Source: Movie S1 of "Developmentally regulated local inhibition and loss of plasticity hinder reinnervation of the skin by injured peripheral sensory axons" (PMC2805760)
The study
The authors cut peripheral axon branches of trigeminal sensory neurons in live zebrafish embryos and larvae with a femtosecond laser, at different developmental stages, and film what the axons do in the skin of the head. The axon endings lie between the two epithelial layers of the skin, in a mostly flat arbor.

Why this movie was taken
It appears to be the basic example of the axotomy and imaging method, with the cut made at 30 hours post-fertilization, when trigeminal peripheral axons are still arborizing. That it is Movie S1 is inferred from file order; the caption gives only a number. Trigeminal sensory neurons express GFP, shown here in white on black, in a single panel. Frames are confocal stack projections. The yellow arrow in the first frame most likely marks the axotomy site. Such recordings lasted about 12 h or more; the frame interval is not stated, and no clock or scale bar is visible in the frames supplied.

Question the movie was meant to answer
After a branch is cut at this stage, what happens to the injured axon and its neighbours, and where, relative to the denervated skin, does any new growth go?

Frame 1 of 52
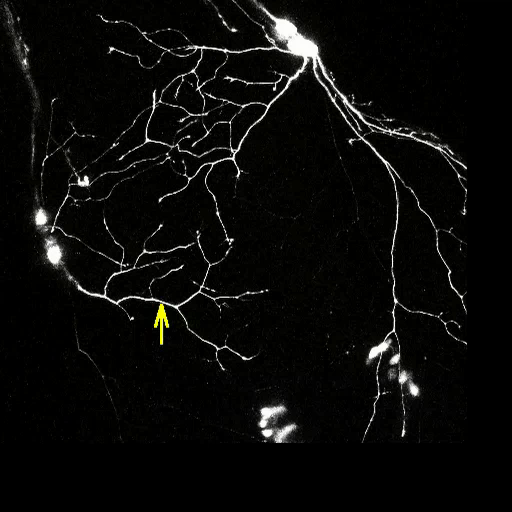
Trigeminal sensory neurons carry touch from the head skin to the hindbrain. Each sends a central axon into the brain and a peripheral axon that branches as free endings between the two epithelial layers, so the nearly flat arbor maps the patch of skin it innervates. At about 30 hours these arbors are still being built: tips extend, branch and retract, and in earlier zebrafish work contact between arbors was repulsive, helping to divide the skin into territories.

Here GFP fills two groups of somata, probably the left and right ganglia. The fainter thick process leaving the smaller group, opposite its arbor, is probably its central axon. From that group one main peripheral axon runs into the skin and divides into many twigs, some ending close to branches of the other group. Sparse areas are not necessarily bare skin, since only GFP-expressing neurons are visible.

The axon is still continuous at the arrow, and its distal branches are smooth and unfragmented, so this is probably just before the cut. Severing there would isolate the distal branches from their soma but spare the proximal side branches. The test is whether the stump, its spared branches or neighbouring axons then grow into the vacated skin, or avoid it.

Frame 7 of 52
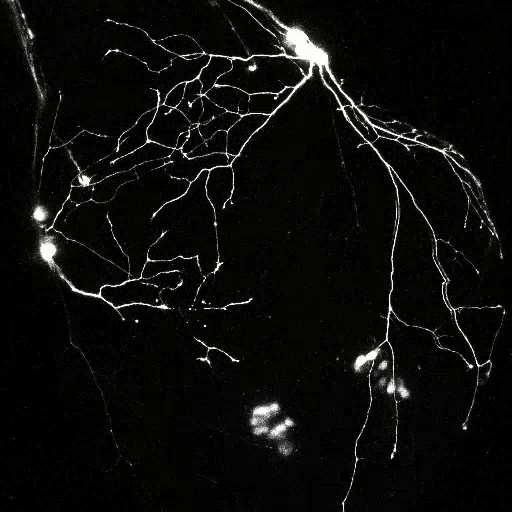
The cut has worked, and the axon segment cut off from its soma is breaking down. The trunk just beyond the cut is now a gap with scattered beads, and the lower branch is isolated as a fragment. More distal pieces, including the upper branch, remain partly smooth, so breakdown is uneven. This fits Wallerian degeneration, which in other axons follows loss of soma-supplied survival factors such as NMNAT2, leading to SARM1-driven NAD⁺ loss and cytoskeletal collapse. Laser damage could explain only the part nearest the cut. The pre-cut image was simply held until now, so the delay since the cut is unknown.

The proximal axon survives and ends in a bright, blunt tip near the cut, probably a resealed stump, with no clear advance into the gap. Its spared side branches persist, except that the small one right beside the cut is curled and beaded at its base, so it may be failing too. One spared branch now meets the end of the severed upper branch.

In the other group's arbor, one short twig facing the sparse skin has lengthened, and the branch meeting the severed upper branch still touches it. That may be ordinary development, so it is not yet evidence of invasion. The imaged field is also larger, so some newly visible endings are not new growth.

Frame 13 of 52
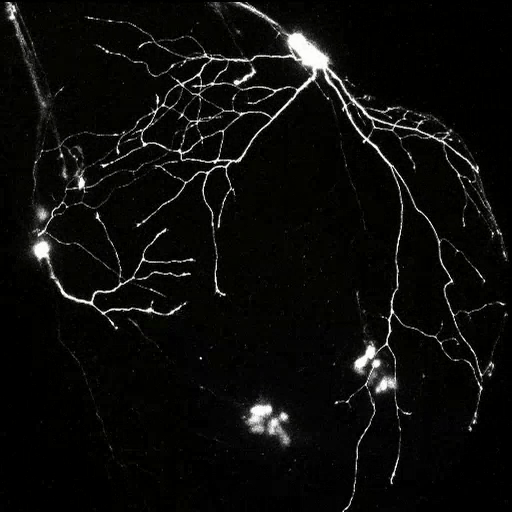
The severed arbor has now degenerated and almost all its debris is gone. Its pieces stayed smooth, then beaded abruptly at different times: the upper branches first, the lower fragment one frame later. This staggered collapse, well away from the cut, favours Wallerian degeneration over direct laser damage. A spared branch that touched a severed one stayed intact as that branch collapsed, so loss of the soma connection, not the local skin, decides which piece dies. The small side branch beside the cut also broke up, leaving a stub. In larval zebrafish, epidermal cells engulf such debris (PMC8200473), a likely route here, but they are unlabelled.

The neighbouring axon that touched a severed branch extended past the contact point as that branch broke down, then stalled with a small forked tip. Loss of a repulsive contact could have released it, but axons of the far arbor are also sprouting in uncut skin, so developmental growth remains possible.

The injured axon has regrown: its cut branch is about a third longer, from its fork, than four frames ago, with new length beyond the stub. Its spared side branches lie straighter but have gained little ground.

A faint axon has crossed the denervated region from the direction of the nearer bright cell cluster, advancing quickly toward the injured arbor. Its source suggests a separate, perhaps deeper, pathway rather than reinnervation.

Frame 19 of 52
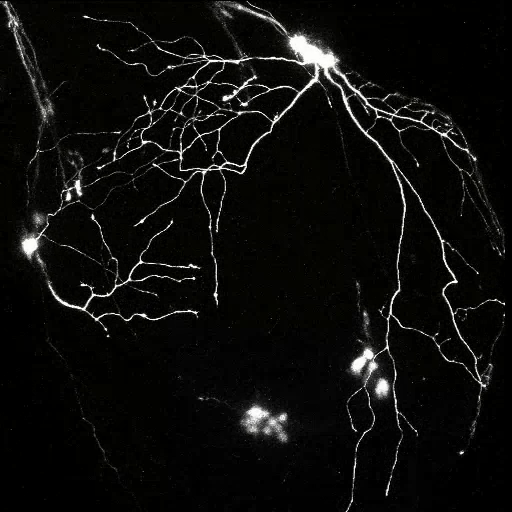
The injured axon keeps regrowing, but slowly and only at the near edge of the denervated skin. Its cut branch has lost its hooked end and become a fairly straight, thin process, now about 60% longer from its fork than just after the cut. The gain lies beyond the stub of the lost side branch, so it suggests a working growth cone rather than simple resealing or straightening. Its spared side branches have also advanced slightly, and a short new forked twig has sprouted from the proximal arbor, so growth is not confined to the stump.

The neighbouring axon has resolved its forked tip into a single one and resumed a modest advance, so its stall was temporary. It and the regrowing tip now lie much closer together, with two spared branches ending just short of its shaft. No contact is visible yet, so repulsion remains untested. Uncut axons of the far arbor are still elongating too, so developmental growth could explain part of this.

The faint axon that crossed the denervated region has carried on past the injured arbor's branches without deflecting, and its trailing part has faded from view. Crossing them so freely suggests it runs at another depth, so it was not reinnervation; most of that skin remains empty.

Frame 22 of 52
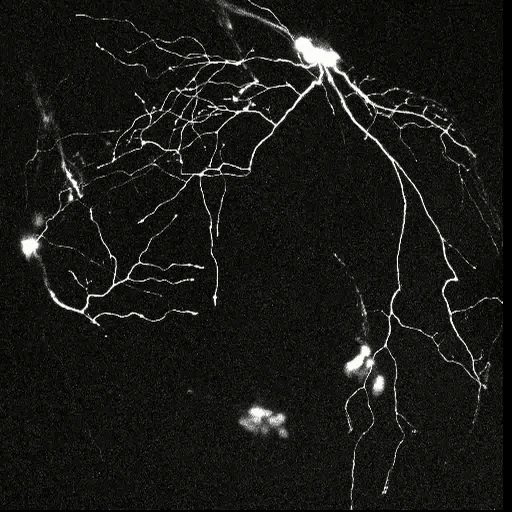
The injured axon's regrowth has paused just inside the denervated skin. The regrowing cut branch has not measurably advanced, and the neighbouring axon's tip beside it has also stalled. One spared branch has lengthened and lies closer to that neighbour's shaft, but still ends short of it. Tips halting close to another arbor could reflect repulsion. With no contact and retraction visible there, though, ordinary growth-cone pausing explains it equally well.

Growth has not stopped throughout the neuron: the young forked twig on its proximal arbor has lengthened back toward its own ganglion, away from the vacated skin, and the uppermost spared branch has extended slightly. Meanwhile the short spared twig near the base of the cut branch, which faced bare skin, has abruptly lost most of its length, leaving an isolated bead where its tip was. Extension and loss therefore seem controlled tip by tip, probably through local cytoskeletal assembly and disassembly, rather than directed at the bare territory.

A faint process from bright cells below the far arbor is lengthening toward the central sparse region. Its parent cell and depth are uncertain, so it cannot be counted as skin reinnervation. The fading of other thin axons accompanies a noisier, dimmer image and need not be retraction.

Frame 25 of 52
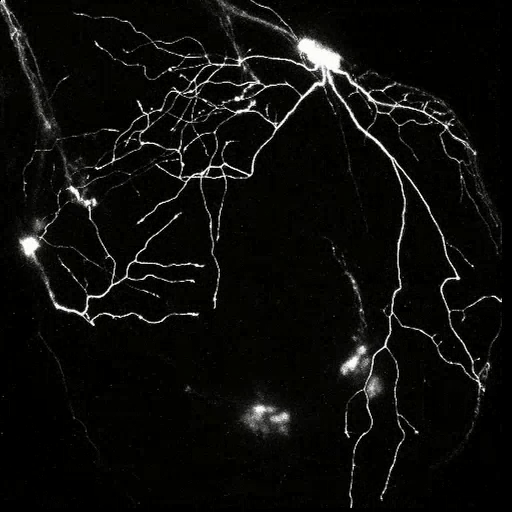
The injured axon is still stalled at the near edge of the denervated skin, even though its neuron can grow elsewhere. The regrowing cut branch holds its position, while the two spared branches beside it and the neighbouring axon's tip gain only slightly. None of these facing tips has visibly retracted, so the standoff suits local inhibition between arbors but could equally be a long growth-cone pause. Meanwhile the young proximal twig has lengthened again toward its own ganglion, leaving a short second sprout at its base. The uppermost spared branch has gained a little ground, so lack of growth capacity throughout the neuron is unlikely. The short twig lost from the base of the cut branch has not regrown, so its loss was not an effect of the dim image.

Faint axons that seemed to fade have reappeared with the cleaner image, so they had not retracted. A thin axon below the injured arbor was also partly visible before and is probably unmasked, not new.

The faint process above the bright cells keeps extending into the central sparse region, and a thin axon from the far ganglion now shows there too, though how much of it is new growth is unclear.

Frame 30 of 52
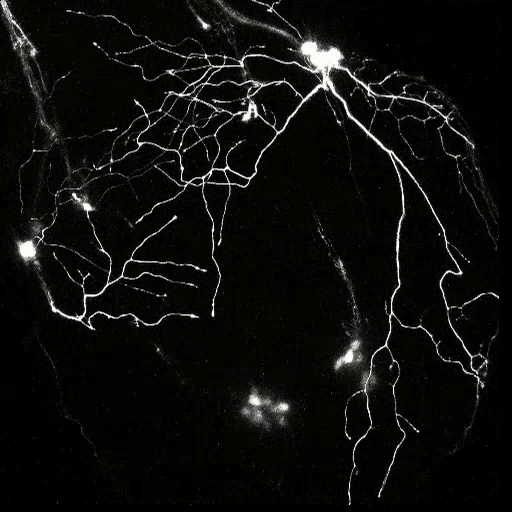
The injured axon still does not reinnervate the lost territory: its regrowing cut branch has barely advanced, and most of the vacated skin has no bright axons. Nearby tips have only crept. Two spared side branches have edged toward the neighbouring axon's shaft without visible contact, and the neighbour's own tip has gained slightly. None retracts, so a persistent pause remains as plausible as mutual repulsion. The neuron's young proximal twig has gained only a little, but the second sprout at its base has lengthened and forked, so local branching there continues while the cut branch stays nearly put. A small sprout has also appeared on the cut branch's own shaft, well behind its tip.

Uncut far-arbor axons are also still building, with a short sprout appearing at a branch point and growing back along its parent shaft, which argues for ongoing development rather than a response to injury.

The faint process above the bright cells has extended steadily and looks like several strands. A second has lengthened from the neighbouring bright cluster toward the denervated region. Both are probably fascicles of other, perhaps deeper neurons, so neither establishes reinnervation.

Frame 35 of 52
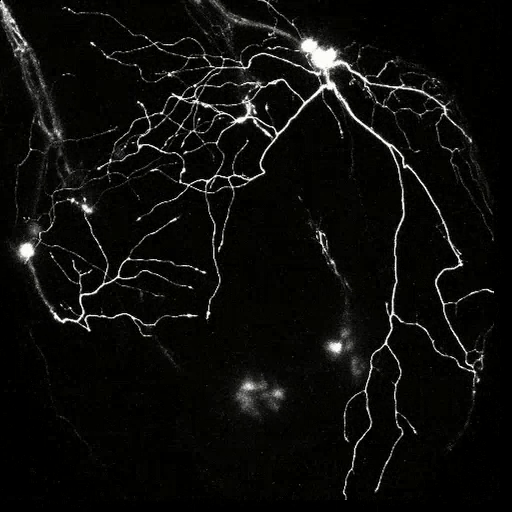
The injured neuron still adds growth without reclaiming its lost territory. The leading tip of its cut branch remains stalled, but a tiny sprout behind that tip seems to have lengthened toward the bare skin. Side sprouts on the proximal twig have also grown. Local branching therefore continues where the main tip does not advance, probably through actin and microtubule assembly along the shaft.

The neighbouring axon's end has bent slightly toward the stalled tip, narrowing the gap, with no clear contact or withdrawal. This neither demonstrates repulsion nor rules it out. Elsewhere, an uncut twig beneath the far ganglion has extended, consistent with continuing development.

The central fascicle's front has splayed into brighter strands, perhaps as its axons separate. The fascicle and both bright clusters have shifted relative to the skin arbors, supporting a different depth. Much of the fascicle's apparent advance here is that shared shift, and the second faint process likewise moved with its cluster, so neither is evidence of reinnervation.

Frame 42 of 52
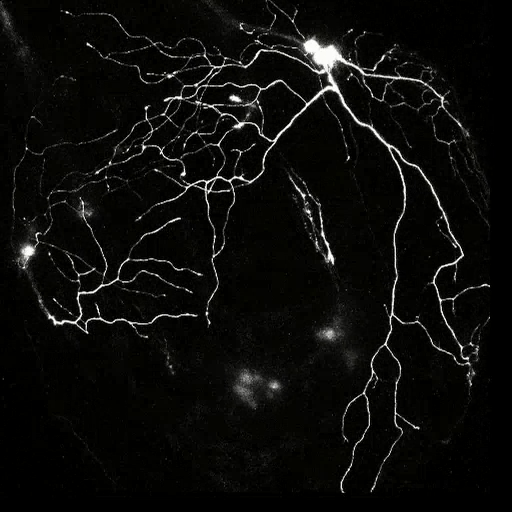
A deeper axon has grown steadily toward the central fascicle and joined it, while the injured skin axon remains stalled. Its bright, spindle-shaped growth cone emerges from a bright spot beneath the far arbor, passes the arbor's thick branch without deflecting, and then follows the fascicle toward the bright cells. It trails a continuous process, so it is unlikely to be a migrating cell. A fainter growth cone does the same, in mirror image, on the injured side: it emerges from behind the cut branch and advances along the other faint process toward the nearer bright cluster. Each fascicle probably offers an adhesive track, as pioneer axons do for followers elsewhere. The symmetry supports a separate, perhaps brain, pathway, so the fainter axon crossing the denervated region is probably not reinnervation. Axons can clearly still extend briskly in this embryo.

The cut branch's leading tip holds its position, though a small sprout now rises from the shaft behind it. The neighbour's tip has crept on past the level of the cut tip, which now faces its shaft, and a sister branch reaches that shaft; neither retracts, although overlap in projection need not mean contact. An uncut twig below the far ganglion also lengthens. The vacated skin remains largely empty, so the block is probably local, with its cause still unresolved.

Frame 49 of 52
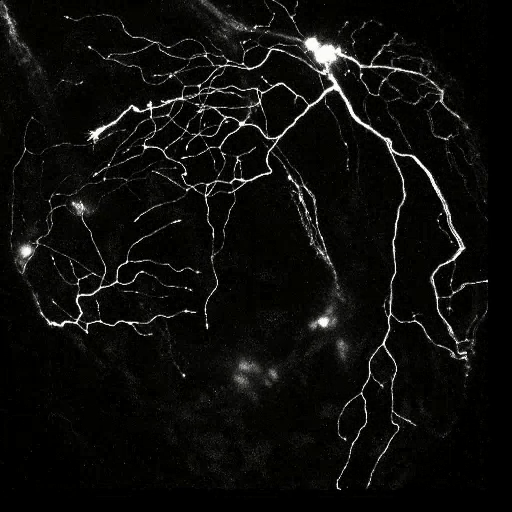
A second fast-growing axon now crosses beneath or above the far arbor, while the injured axon stays stalled. A compact bright spindle inside that arbor stretches out, splays into a large growth cone with finger-like protrusions, then streamlines and advances toward the injured neuron's side. It trails a thick continuous process, so it is probably an axon rather than a migrating cell. It crosses many arbor branches without turning or retracting, suggesting another depth or insensitivity to their repulsion. Its parent neuron is unclear, and it is not heading into the vacated skin.

The earlier follower has passed the fascicle's former front and nears the bright cells. Its mirror-image counterpart on the injured side also gains on the nearer bright cluster, then drifts together with that cluster while the skin branches stay still. That places it probably below the skin, so it does not count as reinnervation. The far ganglion's outer trunk looks thicker and, here, double; uncut trunks have shown such doubling in single frames before, so movement during the scan is likelier than a new axon.

The cut branch and its spared neighbours barely move, and the uncut neighbour's shaft lies slightly closer in front of the cut tip, still without visible contact. Most of the lost territory remains empty, despite vigorous growth nearby.

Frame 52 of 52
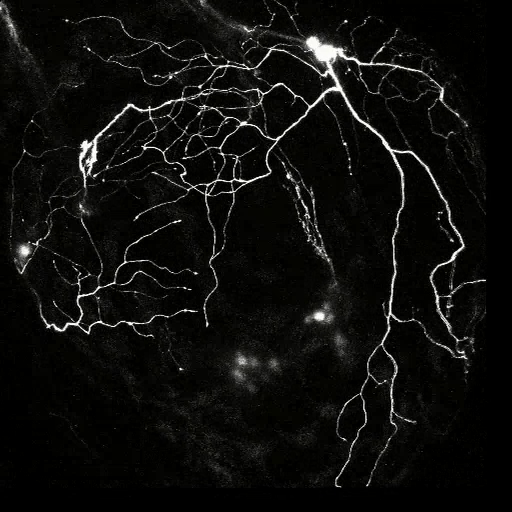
Two fast-growing axons from opposite sides have met head-on. The thick one leaving the far arbor bends sharply, while a bright growth cone emerges from the hazy bright spot by the tip of the injured neuron's uppermost spared branch and heads toward it. Their splayed, finger-like fronts meet, then overlap side by side, with neither visibly collapsing. Such growth suits mirror-image commissural axons using each other as a track, perhaps in the brain. Their depth and the second axon's parent are unproven, and projected overlap need not be contact.

The outer trunk of the far ganglion is single again, as expected if its doubling came from movement during one scan.

The injured axon's cut branch, its spared neighbours and the adjacent uncut tip hold position. By the movie's end, the injured axon has regrown only a short way, and the uncut neighbour's shaft runs just in front of its tip, leaving most of the lower vacated skin without visible GFP skin axons. Axons can still extend briskly in this embryo, so something local to these skin arbors probably limits reinnervation. Mutual repulsion remains possible, but no contact-triggered retraction has been seen.

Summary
Trigeminal neurons sense touch through peripheral axons branching between the skin's two epithelial layers, and at 30 hours these arbors are still growing. No clock is visible, so times are frame numbers. Frames 1–6 repeat one pre-cut image, leaving 46 later images: a 12 h run would give roughly 16 min per frame, while the 30 min interval of the lab's later work (PMC3101194) would give about 23 h.

The cut separated the distal branches from their soma. By frame 7 they were fragmenting, and by frame 13 they had beaded piecemeal, largely away from the cut, and nearly vanished, as in Wallerian degeneration. The small side branch beside the cut was lost too. By frame 19 the injured axon had lengthened its cut branch by about 60%, sending one fairly straight process into the near part of the vacated skin. An uncut neighbour also extended into the upper vacated territory. From about frame 22 the cut tip stalled and the neighbour only crept past it, while the injured neuron kept sprouting proximally, slowly lengthened a spared branch and lost a short side twig. Uncut arbors continued developing. Fast axons, probably deeper, crossed the skin arbors in frames 10–20 and 36–52, in roughly mirror-image paths, and two met head-on.

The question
Partly answered. The injured axon survives, resumes growth and partially re-enters the denervated skin, as does an uncut neighbour, whose shaft runs through the upper vacated region (compare frames 1, 13 and 19). The cut tip then stalls by frames 19–22 and gains little through frame 52, leaving most of the lower territory without visible GFP skin axons. Faint axons that cross it early and late probably belong to a deeper tract, because they run to or from a bright cell cluster and the late one shifts with it.

The frames do not show why growth stops: no contact followed by retraction was seen, and unlabelled axons may occupy "empty" skin. One cut, without an uncut control, cannot separate regeneration from ongoing development; later work reports that cutting at 30 hours raises tip activity (PMC3101194).

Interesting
1. The injured neuron lengthens a proximal twig toward its ganglion and adds sprouts beside it while its cut branch stalls (frames 19–35), and it loses a short twig near the base of the cut branch (frames 21–22). Growth may be controlled branch by branch, or injury may trigger compensatory sprouting. The difference is clear, its cause unknown. Compare uncut siblings, and image microtubule plus ends in both branches.

2. The cut tip stops short of the neighbour, whose own tip slides past until its shaft lies just in front (frames 22–52), without visible retraction. This could be repulsion through fine, unseen filopodia, or a local skin barrier. Another possibility is age: arborization is reported complete at about 36 hours, after which cut axons avoid their former skin (PMC3101194), and at 16–30 min per frame the stall would fall near 33–38 hours. I have low confidence in any of these. Ablate the neighbour's soma during the standoff and see whether the stalled tip advances; cut at 24 hours and see whether the stall comes at the same age.

3. Two thick, fast axons meet head-on, and their splayed growth cones overlap without visible collapse (frames 51–52). They may be mirror-image commissural axons using each other as a track. The meeting is clear in projection; contact, depth and identity are not. Inspect the original optical sections, trace their somata, then ablate one axon before the meeting and test whether the other still crosses.

